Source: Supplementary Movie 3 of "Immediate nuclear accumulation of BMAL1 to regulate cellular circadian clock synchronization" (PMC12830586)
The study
The authors use cultured mouse NIH-3T3 fibroblasts to ask how the clock protein BMAL1 behaves inside cells when the circadian clock is reset by different stimuli, using staining, live imaging, biochemistry and simulation.

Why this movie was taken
It is one of three live recordings (unstimulated, dexamethasone, EGF); this one is the EGF condition (100 ng/mL, a growth factor used as a clock-synchronizing stimulus). The cells lack their own BMAL1 and instead express BMAL1 fused through a linker to the yellow fluorescent protein mVenus, driven by the Bmal1 promoter. Single greyscale panel, taken to be the mVenus-BMAL1 signal (brighter means more reporter); the cells' nuclear marker, H2B-mKate2, does not appear as a separate panel. Widefield epifluorescence, 20x air objective, one image every 3 min with 2 s acquisition. The printed clock runs from 0.0 to 177.0 min; the matching figure gives times as minutes post-stimulation. Played at 15 frames per second. No scale bar is visible in the frames supplied.

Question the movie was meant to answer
Does the distribution of BMAL1 within individual cells change over time after EGF, and if so how, when and in which cells?

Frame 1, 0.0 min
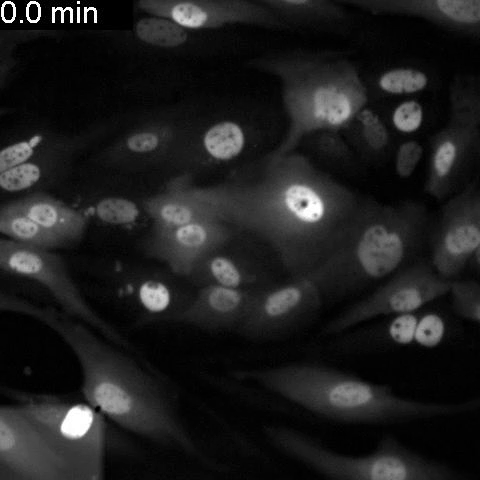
These fibroblasts carry a circadian clock in which BMAL1 pairs with CLOCK in the nucleus and activates E-box genes, including *Per* and *Cry*, whose products later repress the pair. BMAL1 is made in the cytoplasm and, as other work shows, shuttles across the nuclear envelope, with CLOCK binding and phosphorylation influencing where it resides. Here mVenus-BMAL1 replaces the missing endogenous protein, so its signal reports both amount and location. EGF acts through its surface receptor on ERK and PI3K-AKT signalling, and the experiment asks whether that input shifts BMAL1 between compartments within minutes to hours.

At time zero, BMAL1 is already enriched in the nucleus of most cells, spread through the nucleoplasm but reduced in dark round patches that are probably nucleoli. The balance differs between cells: the two abutting round nuclei have almost no detectable surrounding cytoplasmic BMAL1, whereas several spread or spindle-shaped cells carry enough to outline their bodies. Total reporter also varies widely, from faint nuclei to one near saturation, probably reflecting differences in expression and clock phase. This mixed population is the baseline, so a response must be judged within each cell; widefield out-of-focus light makes thick cells' nuclear-to-cytoplasmic ratios approximate.

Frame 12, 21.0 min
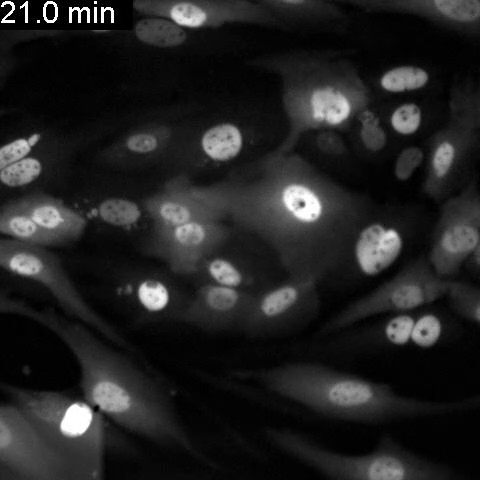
BMAL1 is moving from the cytoplasm into the nucleus most strongly in one cell, the large spread cell with a lobed nucleus beside the very bright central cell. Its nuclear mVenus-BMAL1 climbs steadily from the first frames, to about 1.3-fold by 6 min and 1.7-fold by 21 min after allowing for a field-wide brightening of about 9%, while its faint cytoplasmic signal falls by roughly a third. The opposite changes favour redistribution of existing protein over new synthesis, and the nucleus keeps nearly the same outline, so compaction or swelling is an unlikely cause. Import has probably outpaced export, or BMAL1 is being retained in the nucleus, perhaps after phosphorylation or binding to CLOCK; the reporter cannot separate these.

The irregular nucleus above it gains about 15%, and the faint, granule-edged and elongated nuclei near that cell gain about a fifth to a quarter. The spindle-shaped cell above the two abutting nuclei shifts the other way, losing about a tenth of its nuclear signal by 9 min as its cytoplasm brightens slightly. Most other cells keep their starting distribution. A rise that begins with the recording cannot be tied to EGF without a pre-stimulus period.

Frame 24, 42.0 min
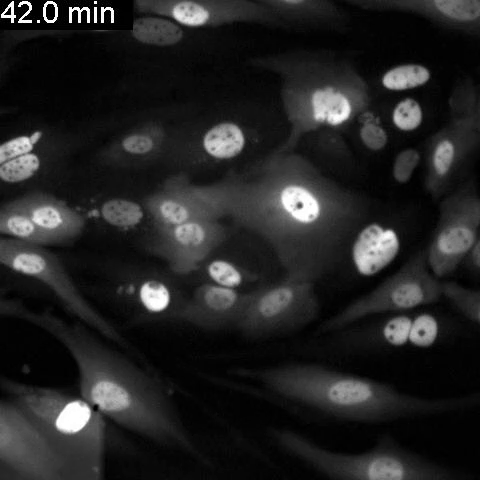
BMAL1 now moves in opposite directions in different cells. In the cell below the very bright central one, the oval nucleus loses about a fifth of its mVenus-BMAL1 between 30 and 36 min while its cytoplasm brightens by about a third, enough to outline the cell body. These reciprocal changes point to net nuclear exit rather than degradation or bleaching, and the nucleus keeps its outline, so this is not envelope breakdown at mitosis. CRM1-dependent export, known for BMAL1 from other work (PMC6347605), or loss of nuclear retention could explain it. The faint nucleus under the irregular-nucleus cell, which had been brightening, also fades by about a fifth at 33 to 36 min, but is too dim to separate export from protein loss.

Meanwhile the lobed nucleus gains about another fifth by 33 to 36 min and then holds it. The granule-edged nucleus and the elongated nucleus at the upper right fill more slowly, each by about 15%, as the little cytoplasmic signal around them fades, so quiet net import accompanies the abrupt exits. One shared EGF exposure thus accompanies divergent responses, probably reflecting each cell's signalling or clock state, though spontaneous shuttling remains possible.

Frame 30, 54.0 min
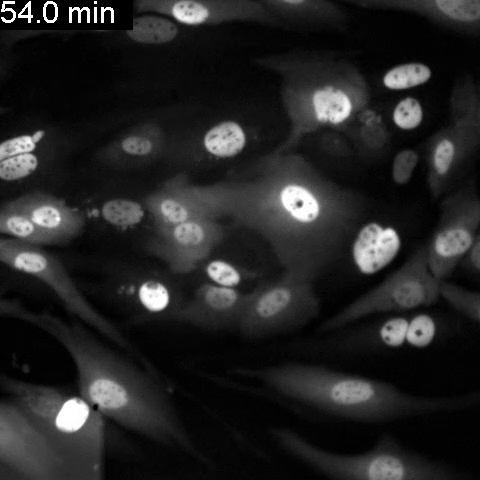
Two more cells abruptly lose nuclear BMAL1. The dim nucleus with granules at its edge, next to the irregular-nucleus cell, is still at its highest level at 45 min, then loses over 40% of its mVenus-BMAL1 by 48 min. A diffuse halo of cytoplasmic signal appears around it at the same moment, so the protein has moved out rather than been degraded. Its granules persist and a similarly dim neighbouring nucleus stays unchanged, which argues against focus drift or bleaching.

In the spindle-shaped cell above the two abutting nuclei, BMAL1 falls by about a quarter between 48 and 54 min, most of it in one 3 min step, until the nucleus stands out only modestly from a cytoplasm that still carries plenty of signal. Its cytoplasm does not clearly brighten, so export is probable rather than shown.

The cell at the right edge imports BMAL1: its nucleus brightens by nearly a tenth while its cytoplasm dims. The lobed and irregular nuclei hold theirs. Such staggered switching probably reflects cell-specific retention or export control rather than a synchronous EGF response; in the study's unstimulated recording a nucleus also loses a third of its BMAL1 within 3 min and later refills.

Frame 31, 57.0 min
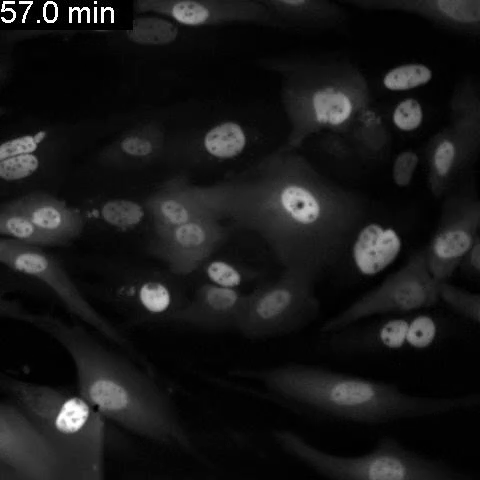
BMAL1 shows no clear new movement between compartments in these 3 min. Nearly every cell's mVenus-BMAL1 signal drops together, in nucleus and cytoplasm alike, whether that cell had been importing, exporting or doing neither. Loss of protein is unlikely to be so synchronous across cells that have been switching at different times, so this is most likely a change in illumination, detection or display scaling.

Within each cell the balance persists. The lobed nucleus still holds its BMAL1 against a dark cytoplasm, while the spindle-shaped cell above the two abutting nuclei keeps a nucleus barely brighter than its cytoplasm. The dim nucleus beside the granules also stays near background, so its earlier loss has not reversed. From here, nuclear-to-cytoplasmic contrast is safer evidence than absolute brightness.

The brightest nucleus, previously saturated, now reveals dark patches, probably nucleoli or other BMAL1-poor regions. Even at very high expression, BMAL1 therefore does not fill the nucleus uniformly.

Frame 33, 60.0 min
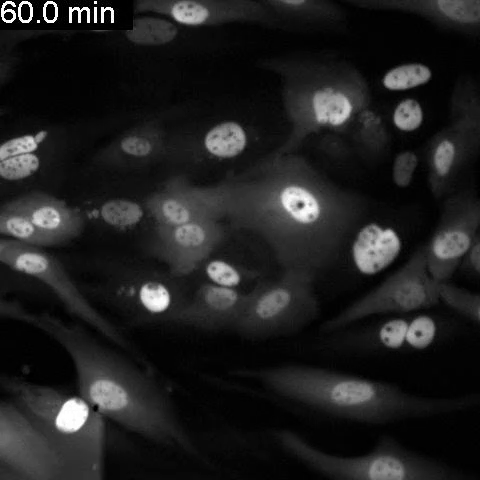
BMAL1 stays in the compartments it already occupied, with no convincing new import or export over these 3 min. mVenus-BMAL1 brightens together in nuclei and cytoplasm across almost every cell, undoing most of the drop at 57 min, although the field is still about an eighth dimmer than at 54 min. This recovery strengthens the earlier reading that the dip was an illumination or display change: fibroblasts that had degraded or bleached their reporter could hardly all make and mature new mVenus protein within one 3 min step.

The cell-to-cell differences survive both the dip and the recovery. The lobed nucleus still retains BMAL1 above a dark cytoplasm, the spindle-shaped cell above the two abutting nuclei still has a nucleus only modestly brighter than its cytoplasm, and the dim nucleus beside the granules remains depleted. An hour after EGF, these cells therefore hold distinct import-export balances, probably set by different nuclear retention or export. The brightest nucleus saturates again, hiding its BMAL1-poor patches rather than filling them.

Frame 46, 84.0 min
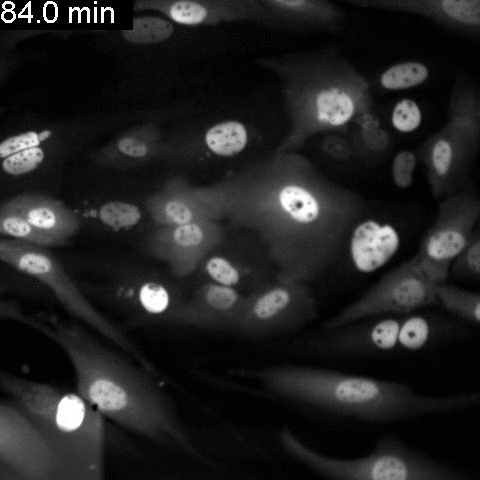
BMAL1 is returning to the nucleus in cells that had exported it, so the earlier exit was reversible. In the spindle-shaped cell above the two abutting nuclei, nuclear mVenus-BMAL1 rises gradually by about 15%, until the nucleus and its dark, probably nucleolar, patches stand out again from the cytoplasm. The oval nucleus below the very bright central cell also refills by about a sixth, back to its level before exit, while its cytoplasm dims slightly. The local gain in nuclear contrast favours re-import or renewed retention over new synthesis. The granule-edged nucleus begins to refill and the faint one beside it becomes a little more distinct, but both remain dim.

The elongated nucleus at the upper right instead loses about a quarter of its BMAL1 between 75 and 81 min, while the round nucleus beneath it stays bright. The nearly dark cytoplasm around it, which had faded as that nucleus filled, brightens slightly, so this is probably another exit. The cell at the right edge keeps accumulating nuclear BMAL1, and the lobed nucleus keeps its own. Such transient, unsynchronized shifts probably reflect each cell's changing balance of import, export and nuclear retention. Refilling takes tens of minutes, whereas exit takes only a few.

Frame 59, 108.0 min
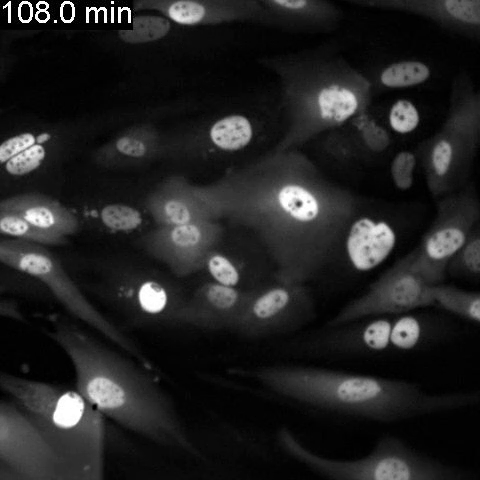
BMAL1 shifts in opposite directions in two faint neighbouring cells. In the cell below the irregular-nucleus cell, the faint nuclear mVenus-BMAL1 fades by about a fifth between 84 and 90 min and does not return, leaving the nucleus little brighter than its weakly labelled surroundings. Net export or lost retention could explain this, but the signal is too weak to exclude degradation. In contrast, the granule-edged nucleus beside it gradually brightens by about a fifth as its cytoplasmic halo fades, so its earlier loss is at least partly reversible, through re-import or slower export. Their opposite trends argue against drift or bleaching as a common cause.

Re-entry does not always last. The spindle-shaped cell above the two abutting nuclei loses about a sixth of its nuclear BMAL1 at 90 to 96 min and remains low, whereas the refilled oval nucleus keeps gaining. The elongated nucleus at the upper right recovers a little, then drops by about a fifth from 105 to 108 min, its second fall. The right-edge and irregular nuclei each gain about 15%, and the lobed nucleus retains its BMAL1. Nearly two hours after EGF, localization probably still depends on each cell's own transport and retention balance.

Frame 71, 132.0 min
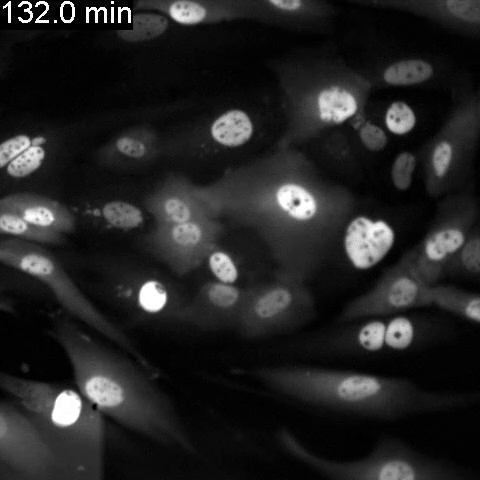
BMAL1 leaves the nucleus of the oval-nucleus cell below the very bright central cell for a second time. This cell exported BMAL1 at about 30 to 36 min and later refilled. Its nuclear mVenus-BMAL1 peaks at about 111 min, slips slightly to 120 min, then falls in every step from about 123 min, ending a third below its peak at 132 min, while the surrounding cytoplasm brightens by about a fifth and outlines the cell body more strongly. The nucleus keeps its shape, so net export or lost retention again fits better than degradation. One cell can therefore cycle between states, probably through switching of a retention or export step rather than a single one-way response to EGF.

Two other nuclei refill: those of the spindle-shaped cell above the two abutting nuclei and of the granule-edged cell gain about a quarter and a third, and the halo around the granule-edged nucleus fades further, as expected for re-import. The elongated nucleus at the upper right completes the fall that began by 108 min, reaching a minimum at about 117 min as its thin cytoplasm brightens slightly, which favours export. The lobed and right-edge nuclei hold their BMAL1, making global bleaching an unlikely cause.

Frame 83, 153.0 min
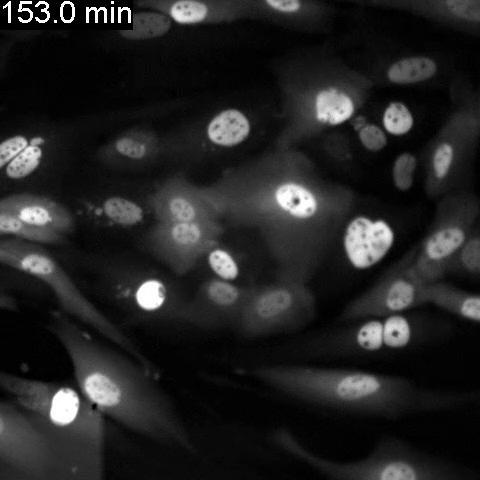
BMAL1 completes its second departure from the nucleus of the oval-nucleus cell below the very bright central cell and then stays out. Nuclear mVenus-BMAL1 falls until about 138 min, to roughly 40% below its earlier peak, and then remains flat at about twice the brightness of a cytoplasm that clearly outlines the cell. The second exit is therefore sustained, probably because export exceeds import or nuclear binding sites hold less BMAL1. Some protein loss could contribute.

The spindle-shaped cell above the two abutting nuclei trends the other way: its nucleus gains another fifth, extending its re-entry, and the granule-edged nucleus also gains a little more. The right-edge nucleus, until now a steady accumulator, abruptly loses about an eighth of its BMAL1 at 132 to 135 min and regains it by 153 min. The elongated nucleus at the upper right refills slightly to 147 min, then drops by about a fifth. These opposite trends within one field again argue for control inside each cell rather than a fading EGF signal acting uniformly.

The lobed nucleus retains its BMAL1. The paired nuclei within one shared cytoplasmic signal shift position without clearly changing their BMAL1 balance, so cell movement alone does not drive redistribution.

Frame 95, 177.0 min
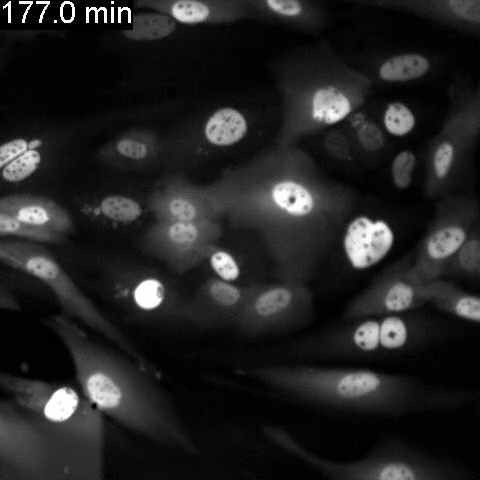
BMAL1 redistributes again in cells that had already reversed once. The granule-edged nucleus holds its recovered mVenus-BMAL1 until 168 min, then loses about 40% by 174 min and falls back to near its starting level. A cytoplasmic halo reappears around it, roughly doubling the signal there, so the protein has left the nucleus rather than been degraded. This repeats its abrupt exit near 48 min. Its granules persist and the round nucleus beside it stays bright, so focus drift is unlikely.

The oval nucleus below the very bright central cell does the opposite, gradually regaining about a sixth from about 159 min. Its cytoplasm changes little, so a second re-import is probable rather than certain. The spindle-shaped cell's nucleus keeps filling and ends well above its level at 0 min, and the lobed nucleus gains about another 15%. The elongated upper-right nucleus recovers modestly, while the faint nucleus below the irregular one becomes a little more distinct as its cytoplasm dims.

Three hours after EGF, cells thus switch out of step, several leaving quickly and refilling slowly, which probably reflects cell-specific transport or retention. Because an unstimulated nucleus in the companion recording shows the same fast exit and slow refilling, EGF is not required for such switching.

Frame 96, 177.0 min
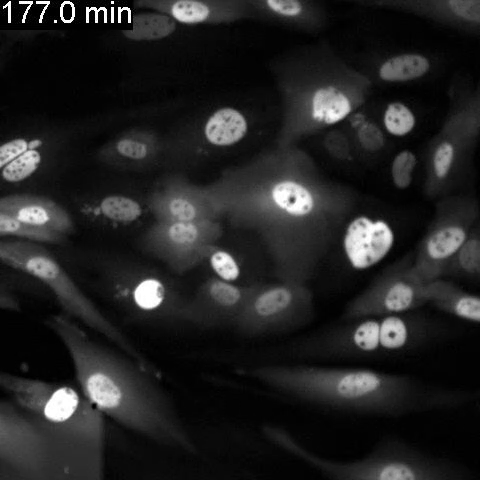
BMAL1 has not visibly moved in any cell, and none could be expected to: the clock still reads 177.0 min, so this is the same final time point shown again, not a further interval. The unchanged mVenus-BMAL1 pattern therefore says nothing new about import, export or protein stability, and it should not be read as the shuttling having settled.

The recording ends with neighbouring cells in different states. The lobed nucleus remains rich in BMAL1 against a nearly dark cytoplasm, while the granule-edged nucleus, just emptied, sits near its starting level within a weak cytoplasmic halo and the faint one beside it is dimmer still. The oval nucleus below the very bright central cell keeps the contrast it had just regained. Whether these late shifts last, or reverse as earlier ones did, lies beyond the movie.

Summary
BMAL1 location reflects the balance of nuclear import, export and retention; inside the nucleus, known work shows it pairs with CLOCK to drive clock genes. At 0 min, mVenus-BMAL1 was mostly nuclear, with very different cytoplasmic shares between cells. The lobed-nucleus cell imported it steadily from 0 to about 33 min, doubling its nuclear signal as its cytoplasm dimmed, then retained it to 177 min. The right-edge cell filled more slowly, mainly from about 40 to 120 min. The oval-nucleus cell below the very bright central cell exported BMAL1 at 30-36 min, refilled by 84, emptied again at about 123-138, and partly refilled after 159. The granule-edged nucleus filled until 45 min, emptied by 48, refilled by about 150, and emptied again at 168-174. The spindle-shaped cell above the two abutting nuclei lost nuclear BMAL1 abruptly at 48-54 min, regained it, dipped at 90-96, then filled beyond its starting level. The elongated upper-right nucleus filled until about 50 min, then fell at 75-81, 105-117 and 147-153. Many other cells changed little. A field-wide dip of about a third at 57 min mostly reversed by 60 and was probably technical. Single-cell control of transport or retention, probably through phosphorylation or partner binding, could explain these shifts; the movie does not identify the mechanism.

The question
Yes: BMAL1 distribution changes within individual cells after EGF, but only in some, in either direction and at different times. Comparing 0 with 54 min shows sustained import in the lobed nucleus and loss of nuclear BMAL1 in the oval, spindle-shaped and granule-edged cells. The 84, 108, 132 and 177 min frames show returns and renewed exits. Opposite cytoplasmic changes support transport in the lobed, oval, granule-edged, right-edge and, more weakly, elongated cells; protein loss remains possible in the faint nucleus. The movie answers how, when and where, but not whether EGF causes it: it has no pre-stimulus period, and the study's unstimulated recording contains a nucleus that also loses a third of its BMAL1 within 3 min, with its cytoplasm brightening, and then refills. Any EGF effect must therefore be one of frequency, timing or extent, which needs many cells. The single-channel display also limits exact nuclear-to-cytoplasmic measurement.

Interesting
First, exit is often fast and return slow: the granule-edged nucleus emptied twice within 3 to 6 min but took about 100 min to refill, and the oval and elongated nuclei also repeat. Such sawtooth changes suggest slow net import interrupted by bursts of export or release. Pulsed kinase activity is one candidate: in hepatocytes, insulin acting through AKT phosphorylates BMAL1 at Ser42 and excludes it from the nucleus (PMC5013695). I am confident of the repeats, unsure of the cause. Image an ERK or AKT reporter alongside BMAL1, and block CRM1, which BMAL1 export requires (PMC6347605).

Second, the strongest, longest-lasting importer has a large, lobed nucleus. Extra genome copies might supply more binding sites, or this may be coincidence in one cell; confidence is low. Relate DNA content and nuclear shape to retention across many cells, and measure BMAL1 binding by photobleaching recovery.

Third, a small BMAL1-positive body stays beside one of the paired nuclei at the left edge from 0 to 177 min. It may be a nuclear bleb or micronucleus that still retains BMAL1. Its persistence is clear; its identity is uncertain. H2B-mKate2, lamin staining and confocal sections would test this.

